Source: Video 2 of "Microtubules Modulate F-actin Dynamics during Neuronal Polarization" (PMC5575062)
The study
The authors film cultured embryonic rat hippocampal neurons around the time one of several neurites becomes the axon. They ask whether microtubules and F-actin influence each other in growth cones (the neurite tips), and whether Drebrin, a protein that binds F-actin and the microtubule plus-end protein EB3, links them.

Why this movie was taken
To compare live F-actin behaviour with endogenous Drebrin in the same cell. A stage 2 neuron (several neurites, no axon yet), transfected before plating and imaged about 24 h later, expresses Lifeact-GFP (green, F-actin) and EB3-mCherry (red, growing microtubule plus-ends). Single panel, epi-fluorescence, 60x objective, one image every 2 s for 5 min; no clock or scale bar is visible in the frames supplied. After filming, the cell was fixed and immunostained; the greyscale image labelled "Drebrin" at the end is this stain, not a live time point. No drug treatment is mentioned.

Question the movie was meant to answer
How does F-actin movement compare between the growth cones of one neuron, and how is endogenous Drebrin distributed among those same growth cones?

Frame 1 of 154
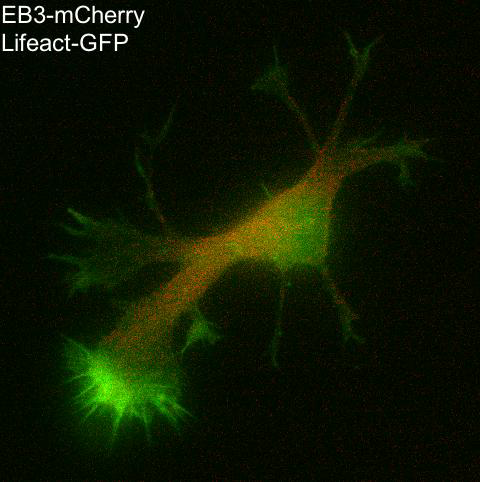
This rat hippocampal neuron is still unpolarised: it has put out several neurites around its soma, each a candidate axon. Each neurite ends in a growth cone, where actin normally polymerises at the leading edge, building filopodial bundles and the mesh between them, while myosin-assisted retrograde flow carries the filaments rearward. Microtubules fill the shaft and growth cone centre, and a few push outward along filopodia. Drebrin, which binds F-actin and EB3, could link the two polymers there. The movie asks whether actin moves differently among sister growth cones, and whether Drebrin's distribution follows that difference.

The cell is already unequal. The growth cone on its thickest process holds by far the most Lifeact-labelled F-actin, in a dense band from which filopodia fan out; the paired fan beside it and the thin neurites around the soma carry much less. Some of this contrast may reflect thickness, since epi-fluorescence sums signal through depth. EB3-mCherry fills the soma and broad shaft and fades where the actin-rich zone begins, consistent with microtubules concentrating behind it, but individual comets are not resolved, so microtubule growth cannot be judged here. The large growth cone may be a future axon, but one frame shows neither actin movement nor fate.

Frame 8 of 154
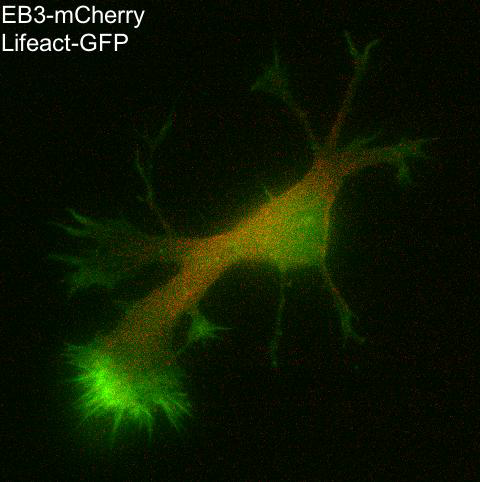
Within about 14 s, this neuron remodels actin at its growth cone edges while its shafts and overall layout hold still, so the fast process here is filament turnover, not neurite growth. In the large growth cone, filopodia shift, shorten or appear: the long spikes on the side nearest the small side branch draw in slightly, and the gaps between neighbouring bundles look more filled with Lifeact signal. Fine actin features stream inward from the rim while the dense band keeps its place and brightness. This is retrograde flow, balanced by new assembly at the edge and disassembly behind, as in other growth cones at steady state (PMC3281045).

The small growth cone beside the thick shaft also responds, pushing out a thin filopodium away from the shaft, probably by formin- or Ena/VASP-assisted elongation at its tip. Low F-actin content therefore does not mean an inactive cone. The thin neurites around the soma change much less. EB3-labelled plus-ends nevertheless move outward, most clearly into the base of the neurite beyond the soma, so microtubules are growing toward its tip.

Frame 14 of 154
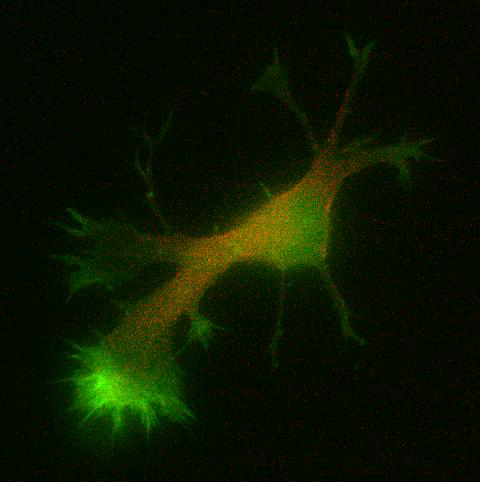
The neuron keeps reworking actin at its tips over these 12 s without lengthening any neurite. In the large growth cone, the flank nearest the paired fan resolves from a crowded fringe into fewer separate filopodia, including a long faint one, and a small actin-rich protrusion by the neck appears and fades within a few seconds. The distal rim still bears discrete bundles with hollows between them. Inward flow continues through them, so bundles that hold their length must be adding actin at their tips, while the mesh between them is probably dismantled.

The small side growth cone thins and shortens the filopodium it had extended, so that protrusion was exploratory and did not commit the cone to advance. The fan's lower lobe holds its diffuse Lifeact signal. On the thin branched neurite, a compact actin spot that was present from the start brightens by about half without moving, a local patch or small swelling gaining F-actin. Sister cones thus remodel independently. EB3 signal shows an outward drift in the uppermost neurite, consistent with microtubule growth there, although no single comet stands out.

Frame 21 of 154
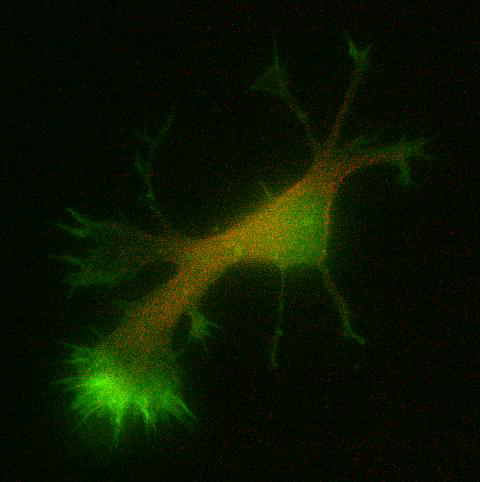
The neuron keeps recycling actin at several tips at once, and over these 14 s the thin neurites join in more clearly than before. The uppermost neurite pulls in one arm of its forked tip as F-actin gathers at the fork. On the neurite beyond the soma, the end filopodia shorten slightly while its downward lobe gains F-actin. Bundle disassembly and local mesh assembly can therefore probably occur close together within one tip.

The large growth cone keeps its dense actin band and its inward flow, while its distal bundles stand out as straighter, separate spikes, probably because the mesh between them thins faster than the bundles. The small side cone becomes narrower, leaving a clearer gap from the shaft, but keeps its short filopodia. The fan's lower lobe loses a little diffuse F-actin.

The actin spot on the branched neurite dims but stays in place, which favours a lasting patch or swelling over a transient one. No neurite lengthens appreciably, and EB3 shows no comet that can be followed in this interval.

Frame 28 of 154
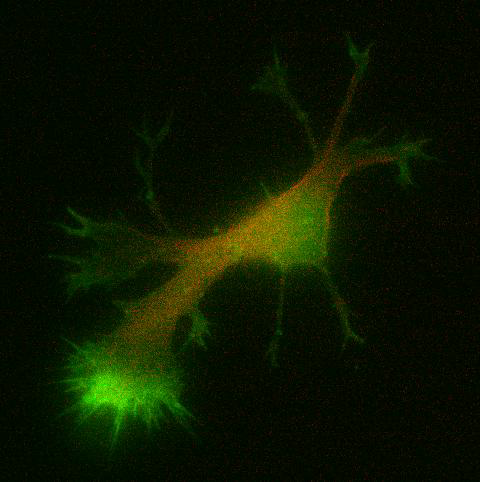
The neuron now shifts actin within its tips, condensing it in some cones and spreading it in others, still without lengthening a neurite. In the large growth cone, the dense Lifeact band becomes more compact and its brightest part sits slightly closer to the distal rim. The distal spikes stand out less from the signal between them, which partly reverses the earlier mesh thinning. Inward flow continues, so the band can only move outward if assembly ahead of it, or bundle merging, outpaces the flow; renewed branched assembly at the rim is probable.

The small side cone shortens its outward-facing filopodium to a stub as another prong, pointing away from the soma, thickens. A fine thread from it toward the large cone persists. The small actin-rich spur on the opposite flank of the thick shaft sharpens and persists. The inner of the two short neurites beneath the soma splays slightly at its end.

The actin spot on the branched neurite remains. EB3 signal brightens along the uppermost neurite at the end of the interval, too late to follow as a comet.

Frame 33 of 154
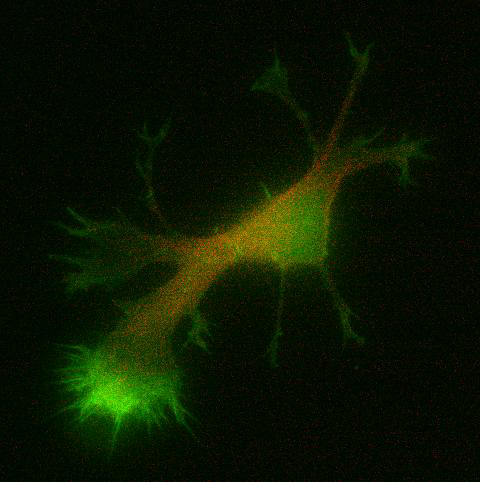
The neuron now thickens actin mesh in one thin neurite while another cone breaks into separate prongs, so sister cones are still acting independently within the same 10 s. On the shorter of the two neurites extending up from the far end of the soma, the triangular web between the tip's spike and its side arm, present from the start, gains nearly a fifth more Lifeact signal. This is probably Arp2/3-type branched assembly refilling a standing lamellar veil. The small side cone does the opposite: its compact body thins into a few prongs, some pointing outward.

In the large growth cone, the flank facing the fan gathers more F-actin and bears a denser row of short filopodia, while the long distal spikes persist. The dense band spreads again, so its earlier compaction was brief, and flow through the cone stays inward. The uppermost neurite loses actin from its fork, perhaps by disassembly. Along the same neurite an EB3 comet moves outward, so its microtubules keep growing as its tip actin declines. No neurite lengthens.

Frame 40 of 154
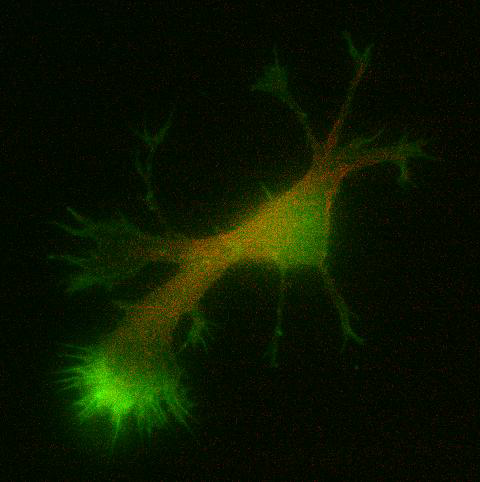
The neuron redistributes F-actin within its large growth cone over these 14 s, so asymmetry exists inside one cone as well as between sister cones. The dense Lifeact band strengthens toward the flank facing the fan, where filopodia become straighter and more separate. On the opposite flank the continuous margin fades, leaving a row of roughly parallel bundles. Probably branched mesh is being dismantled there while cross-linked bundles persist, with assembly or contraction concentrating actin on the other side; these frames cannot separate the two.

The small side cone keeps its prongs. On the thin branched neurite, one arm of the fork lengthens into a fine filopodium, probably by assembly at its tip. The web on the shorter upper neurite persists, suggesting a veil steadier than the side cone's protrusions.

Microtubules grow outward in two places. The EB3 comet in the uppermost neurite nears the fork, and another sets out along the fan's upper axis. Both travel about three times as fast as F-actin flows inward in the large cone. No shaft visibly advances, so plus-end growth here explores the existing shafts without lengthening them.

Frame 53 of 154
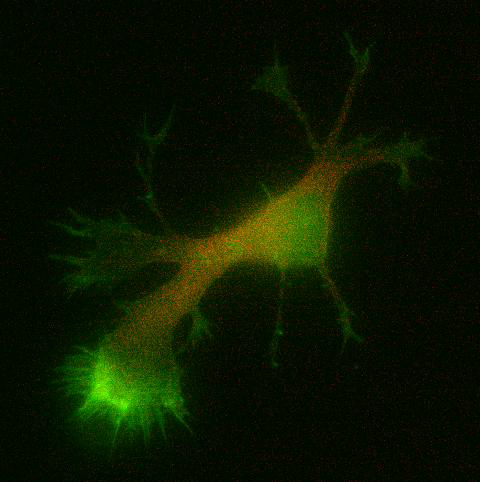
The neuron gathers the large growth cone's F-actin into a narrower ridge over these 26 s, strengthening the asymmetry already present within that cone. The broad Lifeact band resolves, mostly in the second half of the interval, into an arc along the flank facing the fan and around the distal rim. The opposite flank draws in, and its row of bundles collapses into fewer, thicker spikes, so bundles there probably merge as the mesh between them is lost. Myosin II contraction could produce such an arc, as in other growth cones, but so could localised assembly feeding the inward flow. The thinner actin behind the ridge might give microtubules more room, yet no comet can be seen entering.

Elsewhere microtubules do reach their tips: the comet in the uppermost neurite arrives at its fork, and the one in the fan crosses to the bases of its prongs. Neither tip advances. The small side cone has shrunk steadily, losing about a quarter of its area and some 40% of its Lifeact signal since the start. The thin branched neurite extends its second fork arm as the first persists. The web on the shorter upper neurite holds.

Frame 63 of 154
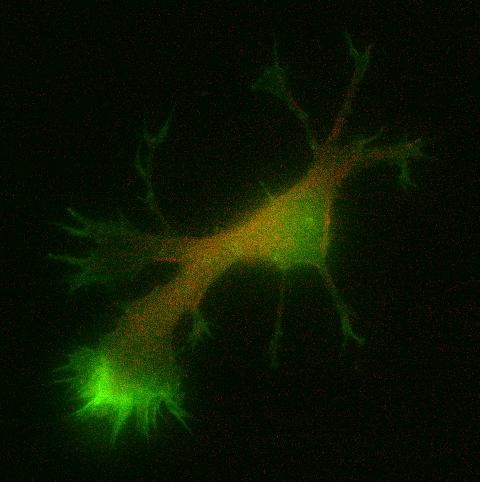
Over these 20 s the neuron converts more of its large growth cone's distal edge from mesh into bundles. The Lifeact-labelled ridge, patchy at first, becomes a more continuous band along the rim, heaviest at the corner toward the fan. Ahead of it, the crowded fringe resolves into fewer, thicker spikes with dark gaps between them. The mesh is probably disassembling or being drawn back into the ridge with the inward flow, while neighbouring bundles zip together and cross-linked bundles survive. The spikes hardly lengthen, so the cone is reorganising, not advancing.

On the neurite beyond the soma, the side arm nearer the soma gains F-actin and stands out more. EB3 comets run outward along this neurite, and an EB3 spot sits in one of its tip prongs at the end, consistent with a microtubule that has grown in. A bright EB3 streak also appears at the fan's base. The actin spot on the thin branched neurite stays in place, while the small side cone changes little.

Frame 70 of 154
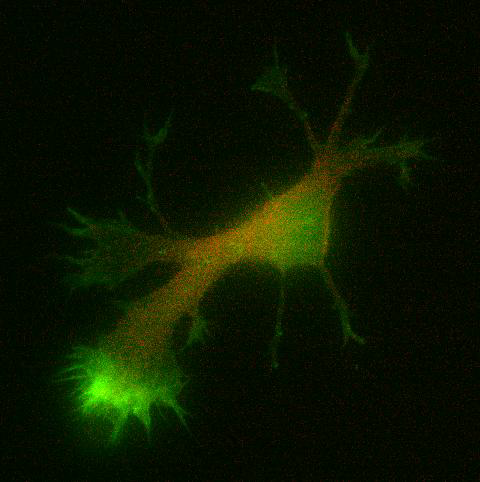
The neuron gathers F-actin into a rounder focus at the large growth cone's corner toward the fan, and neighbouring distal bundles converge over these 14 s. Two central spikes meet into one with a broad, triangular base, leaving deep notches on either side. Filaments are probably zippering together at their roots as they ride the inward flow, perhaps with myosin II pulling them rearward. Filopodia facing the fan remain numerous and separate, so consolidation is strongest distally.

The small side cone partly refills its body and shortens its outward prong; its thread toward the large cone persists. The end of the neurite beyond the soma broadens as its downward lobe fades. An EB3 comet advances along this neurite into the base of its tip, so microtubule entry continues as the actin there is reshaped.

The EB3 streak at the fan's base lasts about 10 s, and its leading end creeps outward before it fades. It is therefore a growing plus-end, or several closely spaced ones, setting out into the fan.

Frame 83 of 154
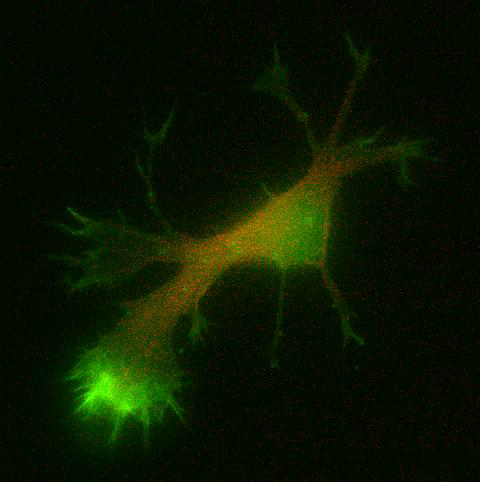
The neuron relaxes part of the distal bundle convergence in its large growth cone and redraws the flank facing the fan. The central spike loses its broad triangular base and stands as a thinner process. Facing the fan, neighbouring fine filopodia merge sideways into fewer, shorter, thicker spikes. The F-actin focus reaches its brightest early in the interval, then spreads along the distal rim and lies slightly farther from that flank. Actin keeps flowing inward throughout, so these changes probably come from where bundles assemble and merge along the rim and not from starting or stopping the flow.

The paired fan changes too: its upper prongs brighten and its lower lobe sharpens into prongs without losing total Lifeact signal, so mesh is probably being gathered into bundles there. The small side cone changes little, and the thin branched neurite's longer fork arm extends slightly.

Microtubules keep growing outward. A comet reaches the tip beyond the soma early in the interval, with others behind it, and an EB3 streak again extends outward from the fan's base near the place of the last one. Plus-ends therefore enter the fan repeatedly along much the same route. No shaft advances.

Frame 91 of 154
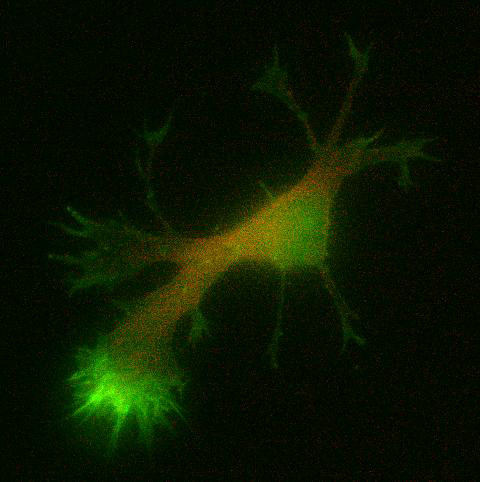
The neuron spreads F-actin back out of the concentrated focus in its large growth cone over these 16 s, reversing part of the earlier gathering. The focus loses its compact peak by stages and breaks into streaks running out toward the rim. Lifeact signal fills in between the distal spikes, whose bases broaden, and the flank away from the fan regains a crowded row of bundles. Renewed mesh assembly around bundle roots, perhaps with less contraction, would explain this; bundles splaying apart is an alternative. Inward flow persists. Short filopodia also extend farther back along the flank facing the fan, toward the neck.

The small side cone holds about the same F-actin in a small body with short prongs. On the thin branched neurite, the longer fork arm shortens slightly as F-actin collects at the fork's base, so its earlier extension was not committed growth. Beyond the soma, the neurite's side arm gains F-actin while its tip splays.

EB3 comets move outward along the shorter upper neurite, so microtubules also grow into the tip that carries the steady web. No shaft advances.

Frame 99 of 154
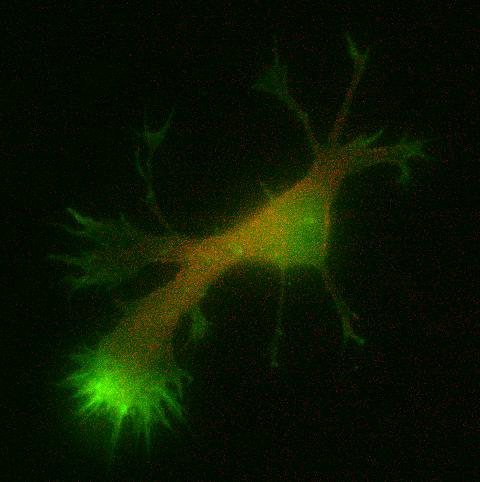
The neuron reshapes the F-actin in its large growth cone over these 16 s, partly undoing the spreading I described last time. The streaked Lifeact signal rounds up into a broad focus in the half facing the fan, from which filopodia now radiate; several there reach farther outward, while the short ones nearest the neck draw back. The brightest zone holds no larger share of the cone's actin than before, so this is a change of arrangement more than of amount. On the opposite flank, the crowded fringe opens into separate, roughly parallel bundles, and filopodia by the neck curl into loops. Mesh is probably lost between the bundles, and buckling of filopodia under the inward flow could explain the loops. The cone does not advance.

The small side cone keeps a filled body, with its fine thread toward the large cone. Beyond the soma, the neurite's end spikes shorten as F-actin condenses at their base. The web on the shorter upper neurite dims slightly as its spike persists, so that veil is less steady than I suggested.

EB3 comets continue outward along the shorter upper neurite, so its microtubules grow as its veil thins.

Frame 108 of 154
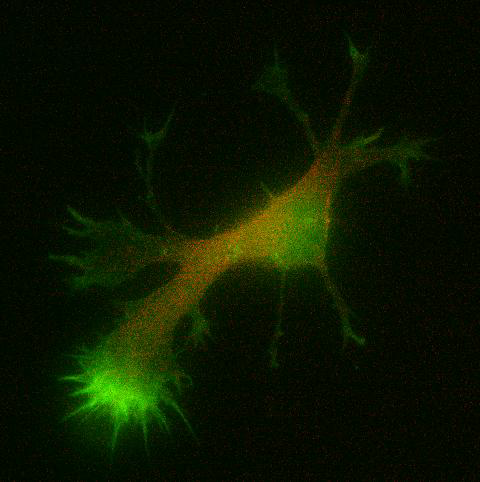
The neuron carries its large growth cone from a gathered state into a more bundled one over these 18 s. The F-actin focus loses its compact peak early, then spreads into a broader band lying farther from the flank facing the fan and nearer the middle of the cone. Filopodia on that flank stand out as longer, separate spikes. On the opposite flank the row of bundles thins while one fine filopodium extends well past its neighbours, and the curled filopodia near the neck persist as loops. Mesh between bundles is probably being lost as surviving bundles elongate at their tips, and the inward flow seen all round the rim could carry the band toward the middle.

The small side cone trades its filled body for short prongs. Beyond the soma, the neurite's side arm condenses into a sharper actin bundle, and F-actin gathers at the uppermost neurite's fork. EB3 signal is weaker and brief streaks cannot be followed as comets in this interval. No shaft advances.

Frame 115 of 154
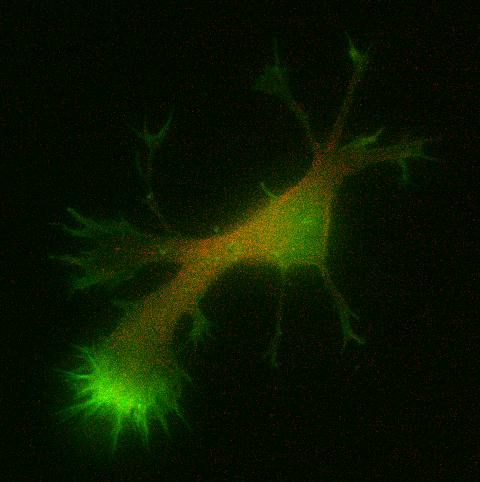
The neuron again switches sides within its large growth cone, now rebuilding mesh where bundles had just separated. On the flank away from the fan, the long fine filopodium shortens, the curled ones near the neck open into a hook, and Lifeact signal fills the spaces between the spikes. Renewed branched assembly probably engulfs the bundle roots as tip growth lags behind disassembly and the continuing inward flow. Facing the fan, several straight filopodia now angle back toward the neck, so that flank still favours bundles.

On the thin branched neurite, a faint prong appears beside the fork's shorter arm, while the spur on the fan-facing flank of the thick shaft sharpens. Beyond the soma, the neurite loses F-actin from its downward lobe and slightly from its end, but its side arm persists and broadens. The small side cone keeps its short prongs.

An EB3 comet moves outward along the distal shaft of this same neurite, so its microtubules grow toward a tip that is losing actin; plus-end growth and actin gain are not locked together here. No shaft advances.

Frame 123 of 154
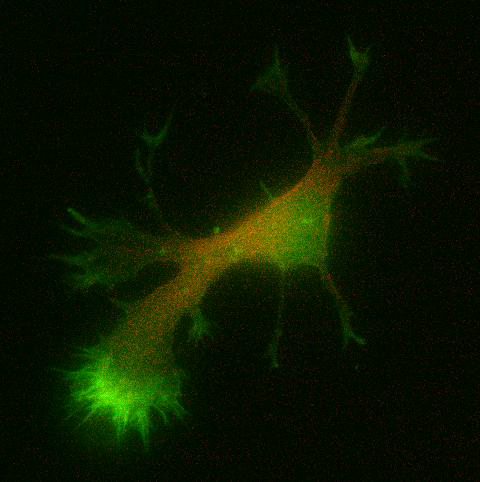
The neuron extends the mesh rebuilding in its large growth cone from the flank away from the fan to most of the rim, and the cone's outline becomes more compact. Several long distal filopodia shorten while one central spike persists, and Lifeact signal fills the bases of a crowded, short fringe. Tip assembly in those bundles is probably falling behind inward flow and disassembly as branched assembly continues between them. The focus also spreads toward the fan-facing side, where the straight filopodia shorten, so the bundle preference I noted there was brief.

Smaller sites change independently. The thick shaft sends a thin filopodium toward the fan, the fan's lower lobe gains a little F-actin, and an actin spot on the soma margin near the fan's base brightens and lasts several seconds. The thin branched neurite's shorter fork arm becomes fainter but remains. The small side cone fills its body slightly. Beyond the soma, the neurite's tip sharpens into prongs.

The EB3 comet on that neurite reaches the base of those prongs, and another starts up the uppermost neurite. No shaft advances.

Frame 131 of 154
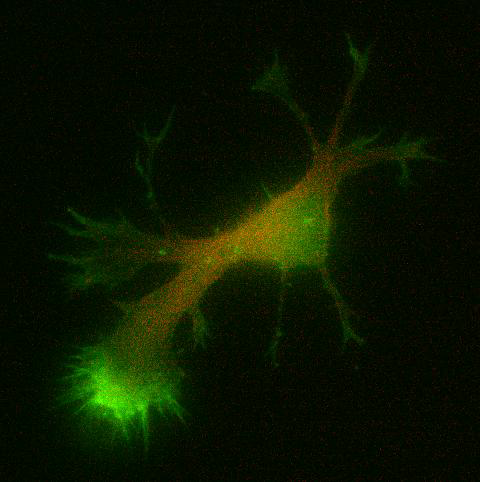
The neuron reconcentrates F-actin in the fan-facing half of its large growth cone over these 16 s, interrupting the broader mesh rebuilding. The Lifeact-labelled focus first sharpens into a streak along that flank, then broadens into a dense band reaching the distal corner. The opposite flank keeps a few straight spikes, while the central spike persists as a thinner process. Mesh between the spikes is probably being disassembled as branched assembly or myosin II contraction concentrates actin on the fan side; inward flow continues and the cone still does not advance.

The thick shaft withdraws its filopodium toward the fan to a short spur, so that protrusion was exploratory. The small side cone narrows, and the thin branched neurite's shorter fork arm shrinks to a stub. On the shorter upper neurite, the web refills as its spike shortens. Beyond the soma, F-actin shifts from the side arm into a broader tip. The actin spot inside the fan's base, visible since the start, brightens by about half, unlike the fading one on the nearby soma margin, so it is a long-lived patch.

An EB3 comet travels up the uppermost neurite to its tip, and another starts along the shorter upper neurite.

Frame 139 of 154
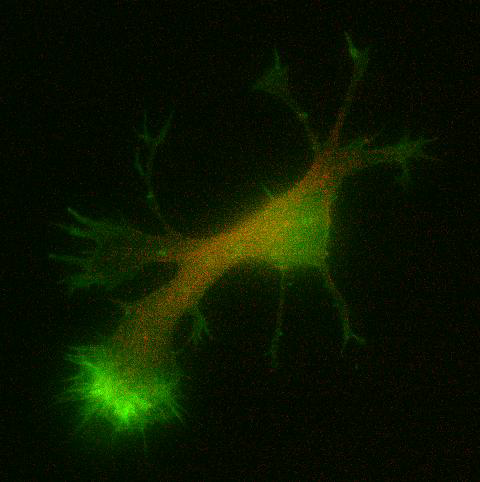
The neuron moves bundling in its large growth cone from the distal rim to the fan-facing flank near the neck. The distal spikes shorten and the long central one, which had held its place since the start, fades to a faint thread. Meanwhile straight Lifeact-labelled bundles sharpen beside the neck, some running back into the dense band. That band spreads toward the opposite flank, where signal refills between the spikes, so the last fan-side concentration was again temporary. Tip assembly is probably falling behind disassembly and inward flow distally, while mesh rebuilds across the cone. The cone does not advance.

The thin branched neurite lengthens its shorter fork arm as the longer one shortens slightly, so even paired filopodia are regulated separately. The small side cone splays into prongs and loses F-actin, and the fan's upper bundles stand out more clearly. Beyond the soma, the neurite keeps its broader tip. The actin spot in the fan's base dims but remains.

A bright EB3 comet runs outward along the fan's axis, the clearest in that process so far, so microtubules advance into the fan while its upper bundles strengthen.

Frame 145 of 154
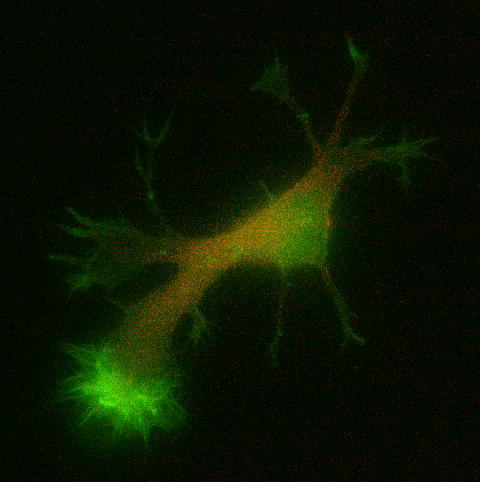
The neuron spreads F-actin out of the distal focus in its large growth cone over these 12 s, making the cone more uniformly radial. The brightest Lifeact signal at the distal corner breaks up by stages into streaks running from the band's inner edge toward the rim. Short, regularly spaced spikes return distally, so the loss of bundling there was brief. On the flank away from the fan, a veil fills out around the straight spikes, probably through branched assembly between their roots. Bundles splaying apart could also disperse the focus; the cone's total F-actin does not change, so actin is being rearranged within it. Bundles beside the neck persist, inward flow continues, and the cone does not advance.

The small side cone begins to refill its body as its prongs draw together. On the shorter upper neurite, the spike shortens while the web stays filled, again favouring mesh over bundle. The uppermost neurite shortens one arm of its fork, and beyond the soma the neurite's tip thins slightly.

The fan's EB3 comet continues to the bases of its prongs, and EB3 also moves outward along the shorter upper neurite.

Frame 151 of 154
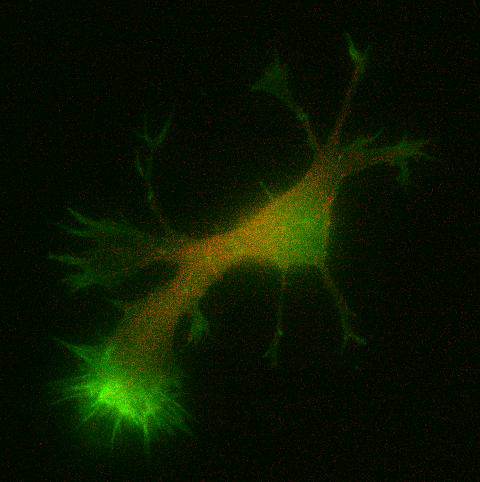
The neuron regathers F-actin in the fan-facing half of its large growth cone and reopens the rim into bundles, so the uniform radial state was another brief phase. The Lifeact streaks merge early into a broad focus there and stay merged. On the flank away from the fan, the veil thins as several straight spikes extend outward, and distal filopodia and one beside the neck also lengthen. Inward flow continues at its earlier pace, so these bundles can lengthen only if tip assembly outpaces it, while the mesh between them is probably dismantled. Myosin II contraction could help gather the focus, but nothing here reports it.

The uppermost neurite regains its shortened fork arm. The inner short neurite beneath the soma lengthens a side prong at its tip, while the small side cone refills its body. The thick shaft's thin filopodium toward the fan shortens to a stub.

EB3 signal still moves outward in the uppermost and shorter upper neurites. Microtubule growth and actin turnover both continue to the end of the live record, and neither brings shaft advance.

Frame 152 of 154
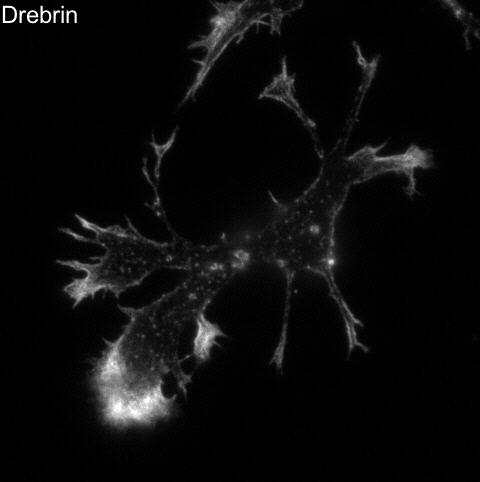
This fixed neuron concentrates endogenous Drebrin in its growth cones, unequally: the stain is strongest in the large cone, forming a broad crescent around its distal and fan-facing margins, where live F-actin was densest. Drebrin probably binds and stabilises filaments there and could help capture EB3-bearing microtubules, as it couples the two polymers in filopodia of newly forming neurites (PMC5537610), but one stain cannot show that. The interior behind the crescent and the soma hold mainly puncta and a few rings; some in the soma and fan's base coincide with live Lifeact spots, so these are probably actin-rich patches.

Across the tips, Drebrin broadly ranks with Lifeact. The small side cone is the exception, Drebrin-rich despite modest and declining Lifeact signal. The fan enriches Drebrin in its lower lobe and prongs, and the neurite beyond the soma in its tip. Weaker-stained tips also remodelled repeatedly, so high Drebrin accompanies active actin without proving that it drives it.

The side cone is broader than when last filmed, and the large cone's long spikes are not evident. The crescent ends near the filopodial bases, which fits weak filopodial Drebrin, although retraction before or during fixation could also explain it.

